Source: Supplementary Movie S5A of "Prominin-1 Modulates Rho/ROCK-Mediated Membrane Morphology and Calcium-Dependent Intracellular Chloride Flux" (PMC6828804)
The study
The authors overexpress, mutate or remove the pentaspan membrane protein Prominin-1 (Prom1) in cultured cells, and examine cell shape, Rho/ROCK signalling and intracellular chloride.

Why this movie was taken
It is the vehicle control for a test of the inhibitors Y-27632 (ROCK) and C3 (Rho), which are filmed in companion movies. Wild-type mouse embryonic fibroblasts (MEFs) were treated with DMSO for 2 h while being loaded with the chloride-sensitive dye MQAE. Chloride quenches MQAE, so the dye is brighter when intracellular chloride is lower. The calcium ionophore A23187 (5 µM) is used to provoke calcium uptake; its addition is time 0 in the paper's protocol. Single greyscale panel, confocal microscope. The protocol gives 1 image per min up to 15 min, which fits the 16 frames here, but no clock is printed. Scale bar 10 µm.

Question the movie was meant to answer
Does MQAE fluorescence in DMSO-treated control cells change over time after the ionophore, and if so, how and when?

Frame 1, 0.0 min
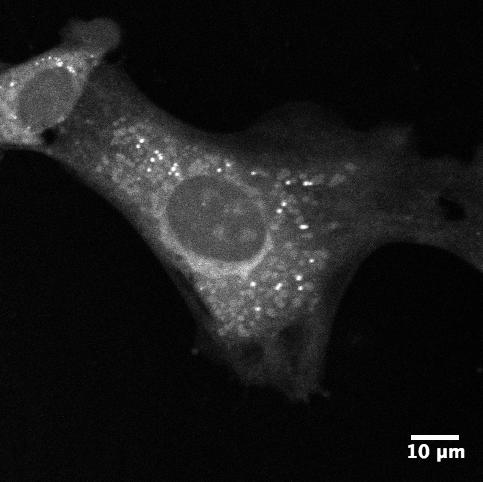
These mouse embryonic fibroblasts have taken up MQAE, whose emission falls when chloride collides with it, so their brightness serves as an inverse readout of intracellular chloride. Fibroblasts generally accumulate chloride above electrochemical equilibrium, largely through cotransporters such as NKCC1, so opening chloride channels tends to let it leave. A23187 carries calcium across membranes. If the calcium rise opens calcium-activated chloride channels, chloride should exit and MQAE should brighten. The companion movies ask whether such a response needs Rho and ROCK; these DMSO cells are filmed with that pathway uninhibited, to see whether the response occurs at all.

At the start, the central fibroblast is well spread and adherent, with broad, thin lamellae around an intact oval nucleus. MQAE is strongest in the cytoplasm hugging the nucleus and weaker in the nucleus and lamellae. Much of that gradient probably reflects cell thickness and dye partitioning, so it cannot be read as a chloride map. Around the nucleus lie many rounded, moderately bright organelles, perhaps mitochondria or endosomes, and a few intense puncta, probably vesicles that concentrate dye. The smaller neighbour has brighter cytoplasm but a nucleus about as bright as the central one; lower chloride should brighten both, so more dye or thickness in its cytoplasm is likelier. This single frame is the baseline for each cell; only change against it can report a chloride response.

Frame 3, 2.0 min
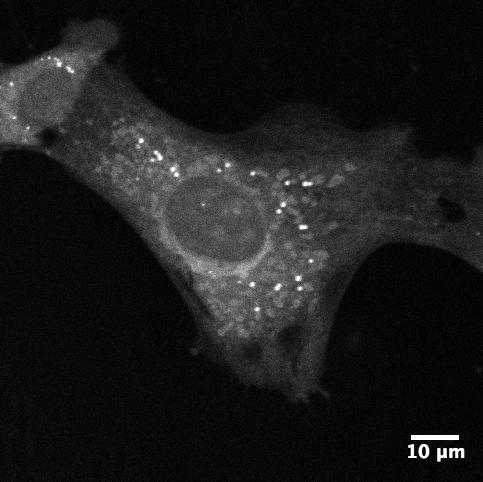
Neither fibroblast shows the cell-wide MQAE brightening that net chloride loss would produce in the first two minutes. Calcium entry through A23187 usually begins within seconds to minutes, so either chloride channels have not yet moved enough chloride, or uptake is balancing its exit.

Instead, MQAE is little changed at 1 min in the central cell, then by 2 min is about a sixth dimmer in its perinuclear crescent and across the neighbour. Chloride entry could quench the dye this way, but the dim, thin upper, right and lower lamellae gain about a fifth to a quarter of their small signal, and the intense puncta persist. That pattern argues against uniform bleaching or dye leak. A slight focal shift toward the substrate is the better explanation: both nuclear borders soften, the central nuclear outline widens slightly, and a tiny punctum over the nucleus sharpens.

The cell edges stay put, so no calcium-driven contraction is visible. The puncta barely move, consistent with vesicles that are mostly not being transported.

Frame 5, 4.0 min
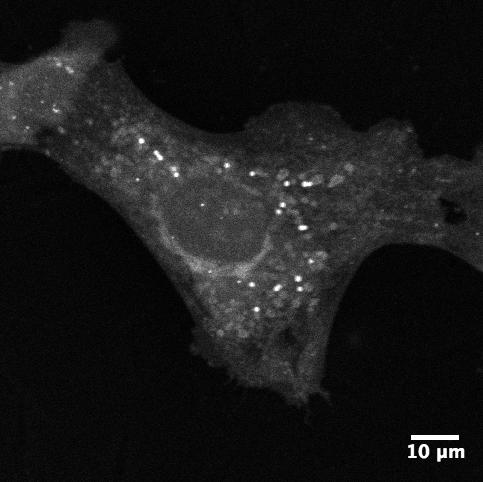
The fibroblasts still show no cell-wide MQAE brightening by 4 min, so there is no sign of net chloride loss. MQAE drops sharply at 3 min in the perinuclear cytoplasm and across the neighbour, to about two-thirds of the starting level, then holds there at 4 min. The neighbour's nucleus now barely stands out, while most of the thin lamellae keep gaining signal. Chloride diffuses through a cell this size within seconds, so a sustained cytosolic change should move the centre and lamellae the same way.

The opposite trends instead strengthen the focal-shift reading: the optical section now probably lies nearer the substrate. The central nucleus is cut in a wider profile, about 13% larger in area than at the start, and sharp lamellar margins come into view with fine filopodia or retraction fibres at the cell's lower tip, streaks probably reflecting cytoskeletal bundles, and small puncta not seen before. A modest chloride rise or some bleaching could be hidden beneath this.

The lamellar margins look more ruffled and faintly scalloped, but their outlines move little, so new protrusion is uncertain. The cell stays spread without contracting, and most intense vesicles remain in place.

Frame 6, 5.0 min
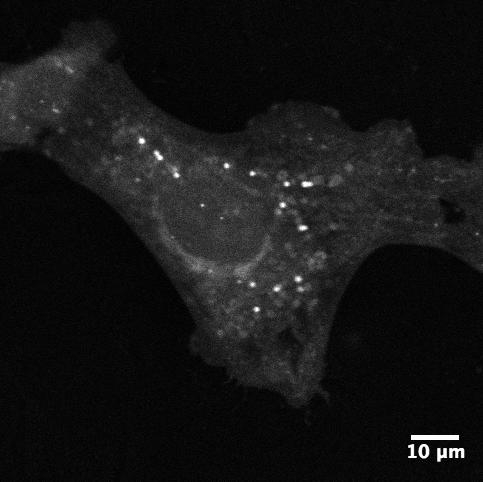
Both fibroblasts now dim together, the opposite of what net chloride loss would give, so an ionophore-evoked chloride efflux is still not apparent at 5 min. In one minute MQAE falls by about a quarter in the perinuclear cytoplasm, around the rounded organelles and in the neighbour, and by nearly a fifth in the central nucleus. This time the lamellae no longer gain but lose up to a fifth too. A shared decline fits a cytosolic chloride rise better than the earlier opposing trends did, but bleaching or dye leak would look the same, and one step cannot choose between them.

Focus probably still contributes: the central nucleus is cut in its widest profile yet, several puncta weaken while a small one over the nucleus sharpens, and the fine processes at the lower tip blur. Most intense vesicles keep their brightness and positions, perhaps because their dye is concentrated and shut off from cytosolic chloride.

The fibroblast stays spread. Small rounded swellings begin to show along the upper lamellar margin, probably blebs or local ruffles, without clear advance or contraction.

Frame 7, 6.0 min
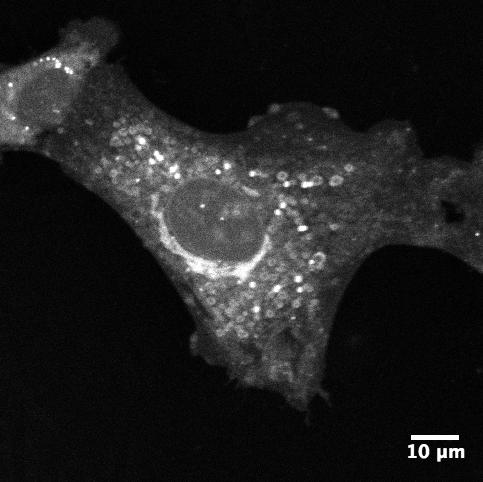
Both fibroblasts brighten abruptly between 5 and 6 min, the first change in the direction expected of chloride loss. MQAE more than doubles in the perinuclear crescent and organelle-rich cytoplasm and rises about 1.7-fold in the central nucleus and 1.8-fold across the neighbour. The lower lamella gains by a similar fraction, while the thin upper and right lamellae gain only a fifth to a third. All compartments move the way a cytosolic chloride fall would take them, but the fractions are too unequal for that to explain the whole pattern. For the same reason, a uniform change in detection is unlikely to explain it.

The optical section may have moved back partway: both nuclear borders sharpen and the central nuclear profile narrows. Yet small spots over the nucleus and fine puncta in the lamella stay in place and become brighter rather than fading, so focus alone does not account for the gain. This recovery makes bleaching or dye leak unlikely as the main cause of the earlier dimming.

Many more of the rounded organelles now show bright rims and dimmer centres, about 2 µm across. They may be vacuolated endosomes or calcium-swollen mitochondria, though sharper focus could simply reveal existing rings. The rounded swellings on the upper lamellar margin stand out clearly, and another appears on the lower flank; they are probably small blebs. The cell does not visibly contract.

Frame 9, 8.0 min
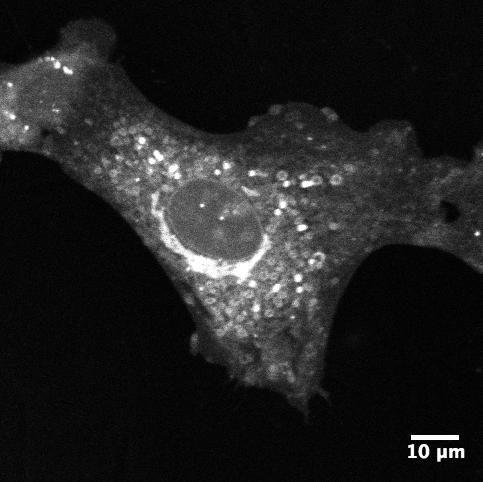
The central fibroblast is brighter at 8 min than at 6 min, as chloride loss would predict, but it does not get there steadily. MQAE in its perinuclear crescent drops at 7 min, then rebounds past its 6 min level, and the organelle-rich cytoplasm does the same. The thin upper lamella changes much less. The neighbour dims at 7 min too, and by 8 min regains its 6 min level in most of its cytoplasm and nucleus, but not in its far lobe or beside its row of vesicles, and its nuclear border fades into haze.

Two cells given the same ionophore could differ in chloride handling, but the blurred neighbour points to a change in focal level there. The central nucleus has a sharper, slightly smaller outline, as if cut at another height. However, fine puncta in its lamella stay as sharp as before or sharper, so focus need not explain all of this cell's gain and a modest chloride fall remains possible. The dip at 7 min means the 6 min rise alone should not be taken as the onset of a sustained response.

The rounded organelles keep their ring-like profiles and mostly hold position, suggesting stable compartments with dye-poor centres. The small swellings on the lamellar margin persist. The cell margins stay largely in place, without visible contraction.

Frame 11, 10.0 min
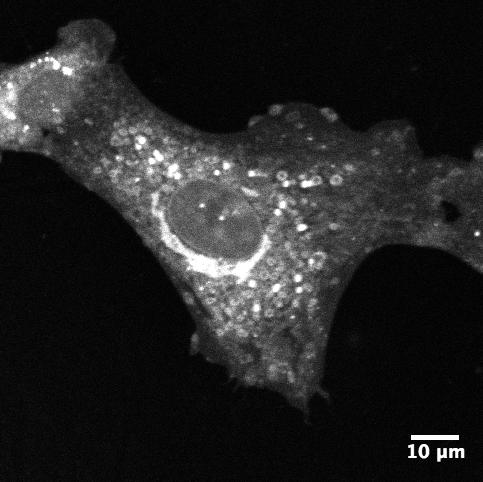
The central fibroblast edges upward from 8 to 10 min, so any continuing chloride loss is slow. Its organelle-rich cytoplasm, nucleus and right and lower lamellae gain a few to about 15%, while the upper lamella does not. The perinuclear crescent looks steady, but much of it is already too bright to register a further gain.

The neighbour makes the larger move, mostly by 9 min. MQAE rises by about half in its cytoplasm and by about 40% in its nucleus and far lobe, taking the cell above its starting level. Chloride equilibrates readily through nuclear pores, so a cytosolic fall should brighten nucleus and cytoplasm by similar fractions, as seen here. The nuclear border also re-sharpens and more vesicles come into view, so a shift in optical section contributes and the share due to chloride stays uncertain. That the central cell changes so little at the same minute argues against a rise imposed on the whole field.

The ring-like organelles and most vesicles hold position, and both cells stay spread without visible contraction.

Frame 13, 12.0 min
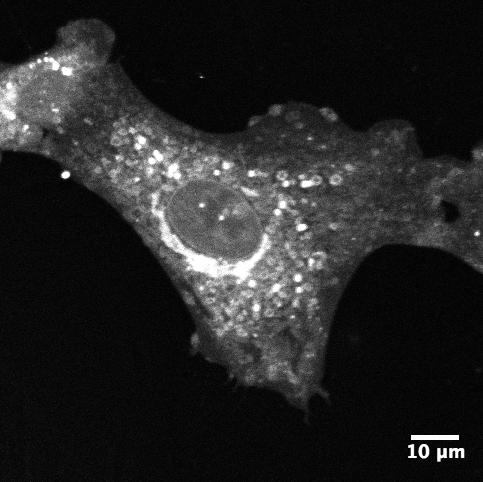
Both fibroblasts stay close to their 10 min level, so MQAE gives little sign of a further net chloride loss through 12 min. The central cell's organelle-rich cytoplasm, nucleus and most lamellae show only minor variation or a gain of a few percent at 11 and 12 min, and the neighbour keeps its bright perinuclear zone. Chloride exit and uptake may be nearly balanced, or the ionophore may have shifted chloride little; nearly steady fluorescence cannot separate these. With the central nuclear border still sharp, this plateau is less affected by focus than the earlier swings.

The ring-like organelles keep their crisp rims and dimmer centres and their clusters stay in place, so they show no progressive swelling or loss. The intense vesicles also barely move. An intense particle about 2 µm across appears against the outside of the lower cell margin only at 12 min, along with a speck in the medium. Nothing at that margin precedes it, so material arriving from the medium is likelier than a vesicle shed by the cell. Neither fibroblast visibly contracts.

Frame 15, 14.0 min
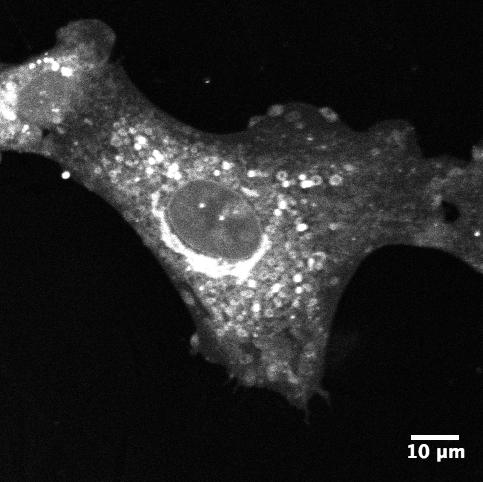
The central fibroblast's MQAE is flat at 13 min, then rises by several percent at 14 min in the organelle-rich cytoplasm, while the nucleus barely follows and most lamellae do not. The neighbour brightens more, by about a tenth, in both cytoplasm and nucleus. Net cytosolic chloride loss should brighten all compartments by a similar fraction, so the neighbour fits a small late efflux better than the central cell does.

A small shift in optical section probably contributes: both nuclei become slightly smaller in profile, and round organelle profiles come into view near the central cell's lower tip. If chloride did fall, it did so modestly. Without Rho or ROCK inhibition, these cells show only a small gain between 10 and 14 min, not a strong new response.

The ring-like organelles and intense vesicles keep their places, arguing against progressive swelling or active transport, and neither cell contracts. The bright particle outside the lower margin has stayed fixed since 12 min, so it has probably stuck to the substrate or cell edge; its origin remains unknown.

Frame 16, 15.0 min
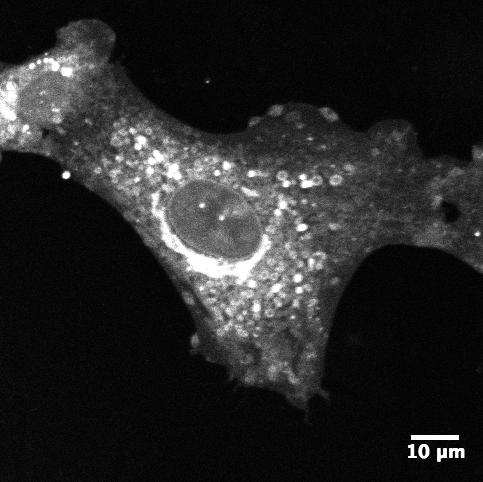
The central fibroblast holds its 14 min gain at 15 min and edges up by a few percent in its organelle-rich cytoplasm, as does the neighbour, with no new abrupt brightening to indicate a burst of chloride loss. The nucleus and most lamellae are unchanged, and most of the perinuclear crescent is too bright to register a further gain.

Over the whole movie, the central cell's perinuclear MQAE dims to about half by 5 min, jumps at 6 min, dips at 7 and rebounds by 8, then climbs slowly. It ends about 1.4 times its starting level in the organelle-rich cytoplasm and 1.2 times in the nucleus. The neighbour ends about 1.5 times brighter in both nucleus and cytoplasm. This persistence in two cells and two compartments fits a delayed, modest chloride loss. The uneven size of the gain in the central cell and the shifts in optical section keep this unproven.

Ring-like organelles and intense vesicles remain in place, and the cells stay spread, with the small marginal swellings still present. Under DMSO, any calcium entry produced no visible contraction.

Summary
MQAE is quenched by chloride, so these fibroblasts should brighten if calcium brought in by A23187 opens chloride channels and chloride leaves. Instead, MQAE first falls to about half by 5 min in the perinuclear cytoplasm and the neighbour, while most lamellae gain until 4 min. Both cells brighten abruptly at 6 min, dip at 7 and partly or fully rebound by 8. The central cell then climbs slowly to 15 min. The neighbour jumps at 9 min and also climbs.

Focus moving toward the substrate probably explains much of the early dimming, because the nuclear profile widens as basal puncta sharpen. It explains the later gain less well: those puncta stay sharp and brighten at 6 min. By 15 min the central organelle-rich cytoplasm is about 1.4 times its starting level and its nucleus 1.2 times. The neighbour gains about 1.5-fold in both compartments. The thin lamellae also end brighter, though focus inflates that comparison. Ring-like organelles become clearer from 6 min. Neither cell visibly contracts.

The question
Partly. MQAE fluorescence does change in the DMSO control: it dips to 5 min, rises sharply at 6 min with a reversal at 7, and from 8 min drifts upward in the central cell, while the neighbour passes its starting level at 9 min. Both cells end brighter in cytoplasm and nucleus, which fits a delayed, modest chloride loss. Focus shifts, crescent saturation and the unequal gain across the central cell leave it unproven. In the companion movies, cells given Y-27632 brighten slightly by 4 min and then fall below their start, whereas those given C3 rise steadily. Wild-type cells in Movie S3A also brighten abruptly, at 7 min, with a sharpened nucleus. With one short movie per condition and no ionophore-free control, these cannot show that A23187 caused the change or settle the role of Rho/ROCK.

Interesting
1. The central cell's perinuclear crescent and organelle-rich cytoplasm brighten more than its nucleus, but the neighbour's nucleus and cytoplasm brighten alike. The central cell may add chloride loss from endomembranes, or dye moving into them, to a cytosolic change. The difference is clear, the cause a guess. Z-stacks with an ER or Golgi marker and a ratiometric chloride sensor in cytosol and nucleus would test this.

2. Rounded organelles about 2 µm across are already present at 0 min, some faintly ring-like; clear rings are more numerous from 6 min and persist. Mitochondria in fibroblasts become globular and ring-like within 10 min of losing membrane potential (PMC5762872), so calcium-stressed mitochondria are possible, as are vacuolated endosomes or a changed section. I am moderately sure of the appearance and unsure of any shape change. Mitochondrial and endosomal markers in z-stacks, with calcium-free medium as a control, could decide.

3. Rounded swellings along the upper lamellar margin first show faintly at 5 min, are clear at 6 min, and remain to 15 min; one more lies on the lower flank. They could be small blebs, ruffles or macropinosomes, and blebs seem likeliest. Their presence is fairly certain, their identity not. A membrane dye, fluid-phase dextran and F-actin imaging would separate these.

